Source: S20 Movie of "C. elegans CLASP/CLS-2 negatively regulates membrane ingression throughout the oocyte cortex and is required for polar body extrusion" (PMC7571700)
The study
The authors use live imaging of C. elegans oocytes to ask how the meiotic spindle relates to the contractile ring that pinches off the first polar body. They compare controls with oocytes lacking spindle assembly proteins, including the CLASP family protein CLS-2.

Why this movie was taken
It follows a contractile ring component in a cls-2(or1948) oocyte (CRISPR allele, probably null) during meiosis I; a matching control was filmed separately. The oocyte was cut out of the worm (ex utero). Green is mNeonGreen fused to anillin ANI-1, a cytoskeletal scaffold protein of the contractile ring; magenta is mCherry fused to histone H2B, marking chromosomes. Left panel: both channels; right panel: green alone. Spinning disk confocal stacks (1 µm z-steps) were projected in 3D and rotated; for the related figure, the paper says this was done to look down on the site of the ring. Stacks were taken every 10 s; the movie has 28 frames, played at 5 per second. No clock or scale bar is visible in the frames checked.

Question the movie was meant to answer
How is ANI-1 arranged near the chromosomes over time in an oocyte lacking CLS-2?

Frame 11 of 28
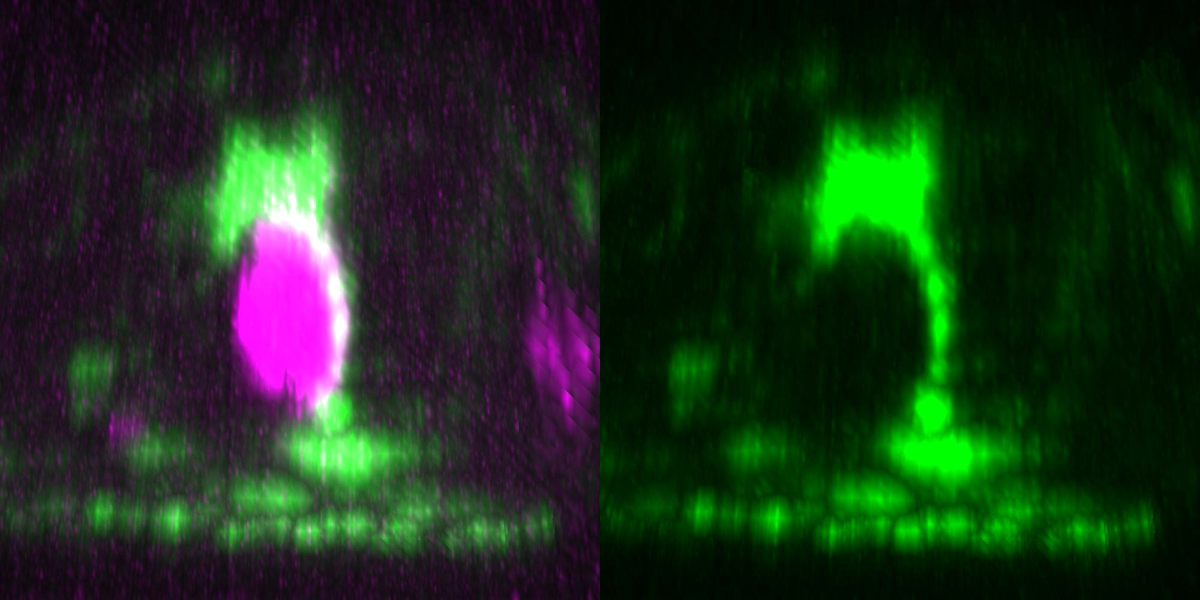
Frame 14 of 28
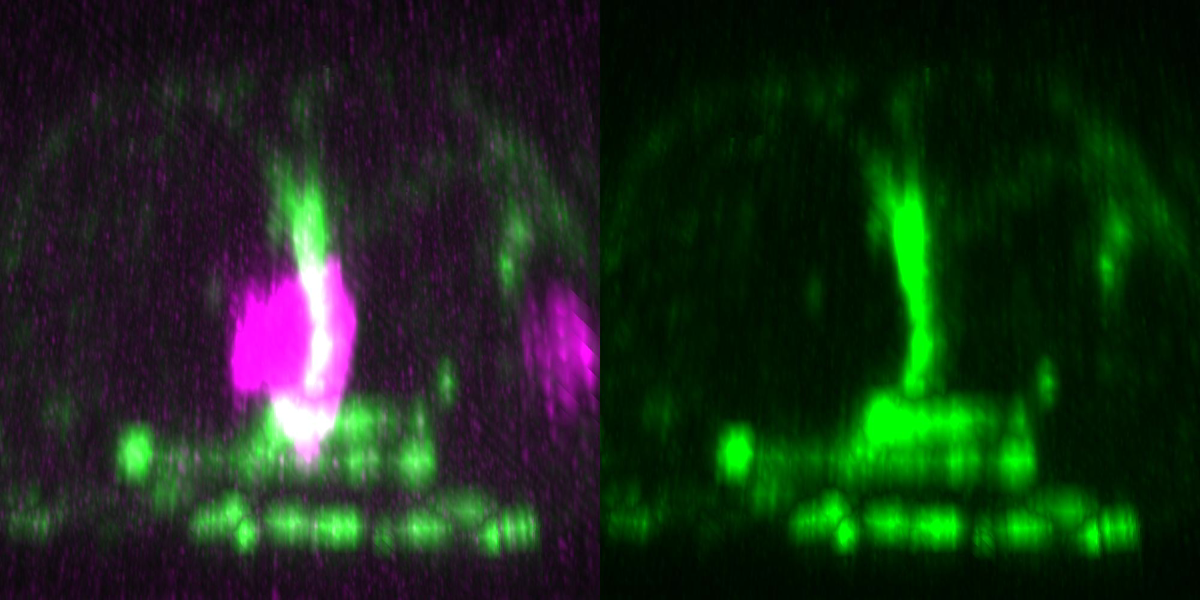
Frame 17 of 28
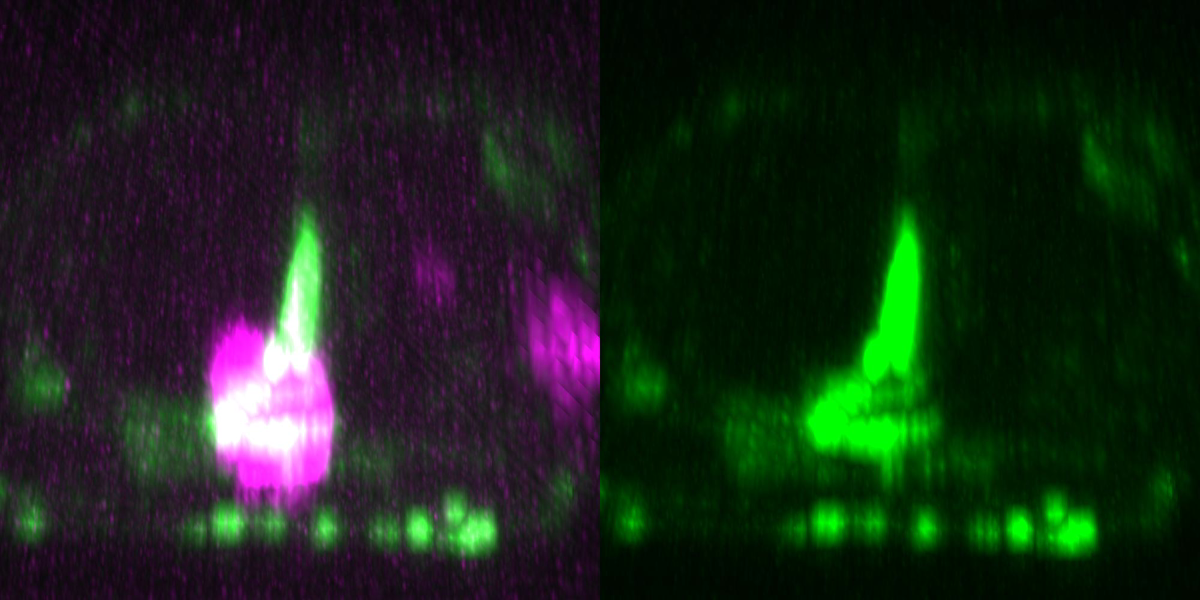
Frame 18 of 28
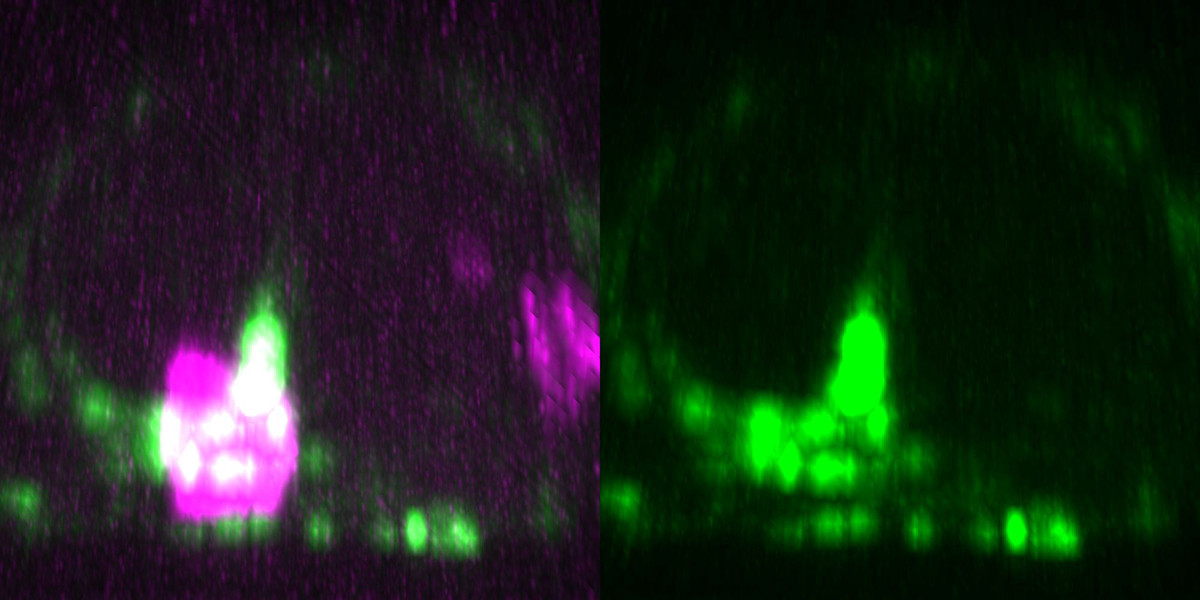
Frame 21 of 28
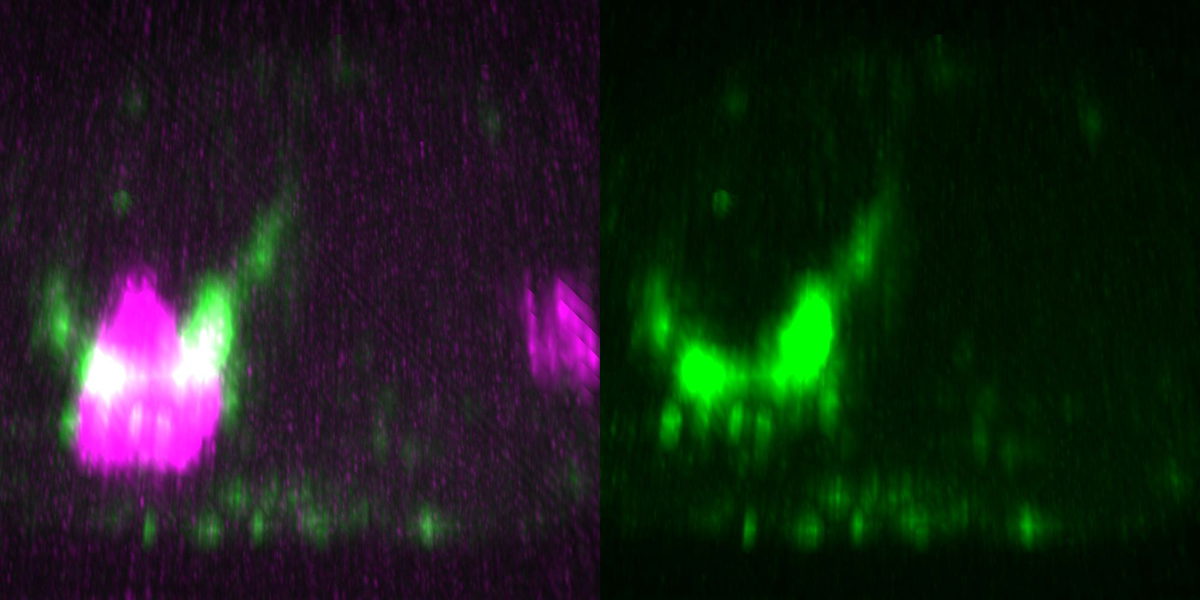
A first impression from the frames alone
A small H2B body crosses the field on a directed, curved path while the main chromosomes barely move. Seen: a dim compact H2B spot starts well outside the main mass (frames 11-12), approaches it (13-14), emerges just beyond the bar (16) and continues away (17-18). It covers very roughly half a chromosome-mass width per 10 s. It is hard to tell from the mass in frame 15 and I do not find it after 18. Through frame 16 the main mass moves far less. Known: C. elegans oocytes show cytoplasmic streaming in meiosis, and sperm chromatin lies in the same cytoplasm. Inference: it may be sperm chromatin carried by streaming, or a stray bivalent or fragment lost from a defective spindle. The first would be an internal flow marker in this movie; the second would bear on chromosome loss without CLS-2.

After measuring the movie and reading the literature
A small DNA-like speck drifts past the chromosomes
In one worm oocyte lacking CLS-2, a faint speck with the histone label, probably sperm DNA inside or outside the egg, moves roughly 12 micrometres in 70 seconds and in this flattened view passes the egg's own chromosomes.

The test that would decide this, the spot's depth in the unrotated stack, cannot be run on the published movie. What follows is one event in one oocyte, and no crossing like it was seen in the 5 other movies opened.

Beside this oocyte's chromosomes a much fainter histone-labelled body is really there. With green bleed-through subtracted it stands 6-9 SD above background in frames 11-13 and 17-18, where comparable places elsewhere reach at most 4.7. It is also visible in frame 16, placed by eye. It rises on the left, bends over the far end of the mass and moves off to the right, 440 px in 70 s. Until frame 17 the mass moves 15-21 px per 10 s against 38-95 for the spot; in the last step the mass is faster. Frames 14-15 show only weak shoulders, so joining the two halves into one crossing is an inference.

Loss of a chromosome would bear on the paper's question, but the spot has only 1.5-2.8% of the displayed signal of a largely saturated mass, where one bivalent should have about a sixth. A projected and adjusted display is a poor scale for DNA content, so a fragment stays open. Sperm chromatin fits better: the spot's width is close to that of sperm-like dots in control S19, though it is dimmer (16-52%) and often rounder, and many oocytes here are surrounded by such dots.

Inside or outside is nearly even. S18 Fig row 7, possibly the same oocyte seen from above, has a faint patch 4-5 um inward of the chromosomes at the time of frame 16. One tilt and scale reconcile an outside nucleus at two times and the spot's offset (57 against about 55 px). But the fit was made afterwards, is sensitive to tilt, and wrongly predicts the nucleus in view at frame 4; it first appears in frame 6. A loose sperm crawling over the oocyte end, at a speed near the published 8.6 um/min, is almost as likely.

I found no comment on it in the paper, although Fig 5A shows a dot at -170 s; Fig 6, S15 and S19 Figs were not opened. The nearest known work shows sperm DNA streaming in meiosis, staying at least 18 um from the spindle in controls and captured in 12 of 51 katanin-depleted zygotes. What would be new is a single close pass without capture in a cls-2 oocyte, where streaming is said to be blocked, and only if the body is inside. What moves it is untested.

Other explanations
(1) Loose sperm outside, crawling or drifting over the oocyte end (about 37%, included above). For: sperm are common around these oocytes; mean crawling speed in the uterus is 8.6 um/min (PMC3561059), near the 10-13 um/min here. Against: the S18 row 7 patch, if that is this oocyte. (2) Stray chromosome or fragment (about 10%). For: cls-2 spindles are defective. Against: the spot has 1.5-2.8% of the displayed signal of the mass, whose pixels are 52-76% saturated, while one of six bivalents should carry about 17%; it is first detected away from the mass. Caveat: a projected, contrast-adjusted display does not add up linearly and depth dims signal, so a whole bivalent is disfavoured, not ruled out, and a small fragment remains open. (3) Different specks before and after f14-15 (about 8%). For: the gap, uneven steps (38-95 px), signal varying twofold. Against: one spot per detected frame on a smooth path. (4) Noise, compression or bleed-through (about 2%). What moves it if inside: microtubule streaming or cytoplasm squeezed by furrowing; untested.

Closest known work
PMC11288632 (opened), nearest: sperm DNA and mitochondria move long distances with streaming in the C. elegans zygote, mostly from anaphase I. Same: sperm DNA moving in meiosis, if the inside reading holds. Differs: control sperm contents stayed at least 18 um from the spindle (15 movies); with katanin RNAi they came within 5.5 um and were captured in 12 of 51. Left as new, only if inside: 1 close pass without capture in a cls-2 oocyte. PMC3561059 (opened): sperm crawl at 8.6 um/min in the uterus, which makes the outside reading ordinary. PMC7252350 (opened): histone::mCherry labels sperm nuclei. PMC10979973 (not opened): preprint of the first. Yang 2003, Panzica 2017 and Kimura 2020: cited in those texts, not opened.

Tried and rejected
ANI-1 bleed-through: removed by regression; the spot survives. Noise: peak survey and blank positions. Whole-field drift: the right-edge body moves only a few pixels during f11-18. Whole bivalent: signal too low, with the display caveat. Search before f11 and after f18: nothing found. Automatic tracking in S24 and S26: S24 gave 3 usable tracks in 3 oocytes; S26 gave runs up to 5.8 um in 50 s, links not checked by eye, so no rate is claimed. In S19, dots moved a median 3-28 px per frame, slower than most steps here, with different whole-field motion. z scale from slice periodicity: no usable peak.

